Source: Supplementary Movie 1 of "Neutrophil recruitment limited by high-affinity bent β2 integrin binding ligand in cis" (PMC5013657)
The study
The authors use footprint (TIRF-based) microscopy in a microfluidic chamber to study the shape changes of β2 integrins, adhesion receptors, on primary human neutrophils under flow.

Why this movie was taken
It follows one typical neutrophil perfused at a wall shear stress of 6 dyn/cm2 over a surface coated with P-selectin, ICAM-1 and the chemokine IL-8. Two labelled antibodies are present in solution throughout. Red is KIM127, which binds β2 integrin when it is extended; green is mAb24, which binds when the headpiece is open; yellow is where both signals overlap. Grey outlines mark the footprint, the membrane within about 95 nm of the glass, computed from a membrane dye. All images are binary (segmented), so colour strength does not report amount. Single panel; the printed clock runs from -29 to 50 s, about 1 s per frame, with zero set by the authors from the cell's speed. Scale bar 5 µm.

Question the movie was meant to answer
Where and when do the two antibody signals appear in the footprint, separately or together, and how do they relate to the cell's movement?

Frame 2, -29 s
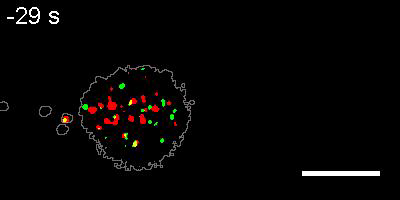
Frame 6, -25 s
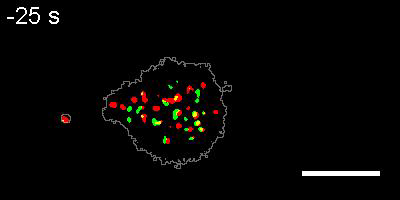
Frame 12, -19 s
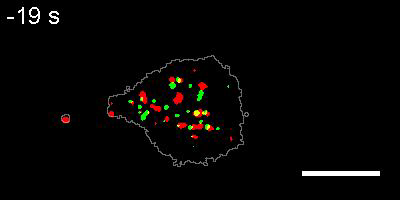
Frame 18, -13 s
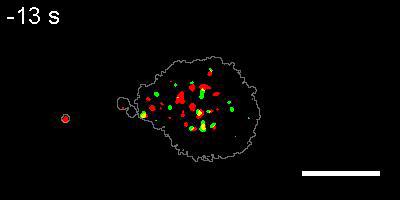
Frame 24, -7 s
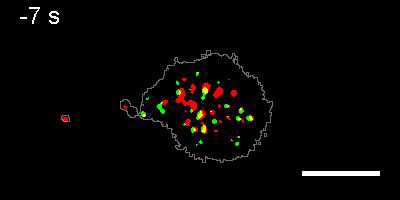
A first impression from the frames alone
In mixed clusters, mAb24 seems to sit repeatedly on the upstream side of KIM127. Seen: in many partly overlapping clusters the mAb24-only rim faces the tail and the KIM127-only rim faces the front, with overlap between them. By eye, examples include clusters at -25, -11, -7, 0, 2, 16, 23, 38, 42 and 50 s. There are exceptions and the offset was not measured. Inference: sequential exposures of a moving cell should give an offset that shrinks at arrest, but this one appears to persist, so a fixed channel misregistration is the simplest explanation. If so, some single-positive area, and some sites called separate, are really double-positive. If registration is good, open and extended integrins would be sorted along the flow axis inside clusters, which the notes do not describe.

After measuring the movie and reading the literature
Green sits upstream of red: probably channel misalignment
In one filmed neutrophil the green antibody signal (open integrin heads) lies on average about 0.1 micrometre upstream of the red one (extended integrins), before and after the cell stops, which is probably a small misalignment of the two colour channels, although no alignment beads were available to prove it.

What could not be done comes first: there were no colour-alignment beads, no reversed flow, and only one cell as a movie. The cause below is inferred.

As a human neutrophil rolls to a stop, two antibodies report β2 integrin shape: KIM127 (red, extended) and mAb24 (green, open head). The first reader noticed that in mixed clusters green tends to face upstream. Measurement confirms it for this cell. Cross-correlation puts green 1.76 px, about 0.11 um, upstream of red. The direction holds in 16 of 16 time windows and in 105 of 132 linked clusters. Red matched to itself a frame later gives no offset, and red compared with green eight frames later still does, so the offset belongs to lasting structures.

It is not one rigid vector. 27 of 132 clusters do not point upstream, and late in the movie only 32 of 48 do. At equal image position the offset is 0.43 px smaller after arrest. In one fixed window it weakens and partly returns, and a cross-flow part of 1.4 px appears late. Size-matched pairs are as scattered as others. These results weaken the claim of a constant optical shift.

Three explanations compete. Photographing a moving cell in one colour and then the other should give an offset that almost vanishes as the front slows tenfold; it falls only from 2.0 to 1.6 px. Sorting of receptors along the flow fits the direction. But in the dye-swap crops the green dye, now on KIM127, is again on the left: order follows dye. That is two clusters by eye without printed orientation, and the whole dye-swapped cell looks mixed. A misaligned colour channel fits the common direction, the dye swap and the dependence on image position, though position in image and in cell are hard to separate. The paper uses an image splitter and describes no registration in the passages read. Shifts near 100 nm are ordinary. I put misalignment at about 78% and sorting alone at about 10%.

Does it matter? A little, for this movie. Moving green by 2 px raises my yellow count near arrest from 8.0 to 9.8, near the paper's mean of about nine, but part of that rise is built in. Green clusters with no red contact hardly change, 6.6 to 5.8 of 16, so this does not remove the paper's separate open-but-bent class here. Whether other cells carry the same shift was not measured.

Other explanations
1. Sequential exposure of a moving cell: about 4% as main cause. For: offset larger in rolling; speed alone has slope -0.18 [-0.51,-0.10]. Against: the footprint front slows from 5.5 px/frame (first 8) to 0.52 after arrest while the offset only falls from 2.01 to 1.64; with position included speed is -0.06 [-0.33,0.01]. Best whole-pixel cluster displacement is zero in 79/80 intervals. Simultaneous capture is inferred from the splitter, not stated.
2. Flow-axis sorting of open and extended integrins: about 10%. For: direction matches flow, strongest in rolling (43/47 clusters), weaker late (32/48). Against: position-dependent offset; dye-swap crops show the opposite antibody order; 7a does not show a consistent antibody order.
3. Biological or random sorting plus partial misregistration: about 5%. Would explain the post-arrest change; not separable here.
4. Codec or segmentation: about 3%. Against: neutral text unshifted, thresholds agree. Authors' segmentation cannot be rechecked on raw pixels.
5. Tilt of single integrins: under 1%. LFA-1 tilts with actin flow, but an integrin is about 20 nm long (established knowledge).

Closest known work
Nearest opened: PMC5954143, on correcting channel shift. Same: shift of this size, found by correlation. Differs: not this microscope or data. Left as new: only the measured offset in this one movie, a data-quality note.
PMC5725580 (opened): LFA-1 tilts along actin flow in migrating T cells; molecular tilt, not 0.1 um separation of two antibodies.
PMC5013657 (source, opened): same data, offset not mentioned.
PMC9576791 (not opened): image splitter with chromatic correction.
PMC4136924 (not opened): spatial distribution of low- and high-affinity LFA-1 in migrating T cells.

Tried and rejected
The first two footprint trackers failed (one locked on the scale bar): cell-frame and speed fits in checks are void, and the centroids in a check are not used; redone in a check. Debris left of the cell: green in only 2 of 10 sampled frames, 0.4-1.1 px left of red, too little.
Effect of correction: moving green +2 px raises green overlapped by red from 36.8% to 44.7%; -2 px gives 19.8%; 8 px shifts give 6.6-12.7%. Green clusters with no red contact 6.6 to 5.8 of 16.0 (5.5 at +1 px). Mean of frames 29-33, yellow/red/green clusters: 8.0/24.6/16.0 before, 9.8/23.2/14.2 after; yellow area 104 to 145 px. The shift was chosen to suit overlap, so part of this rise is built in; -2 px lowers yellow to 3.8.
Size-matched pairs were expected to show a tight common vector; they did not (SD 1.4-1.6 px in x).

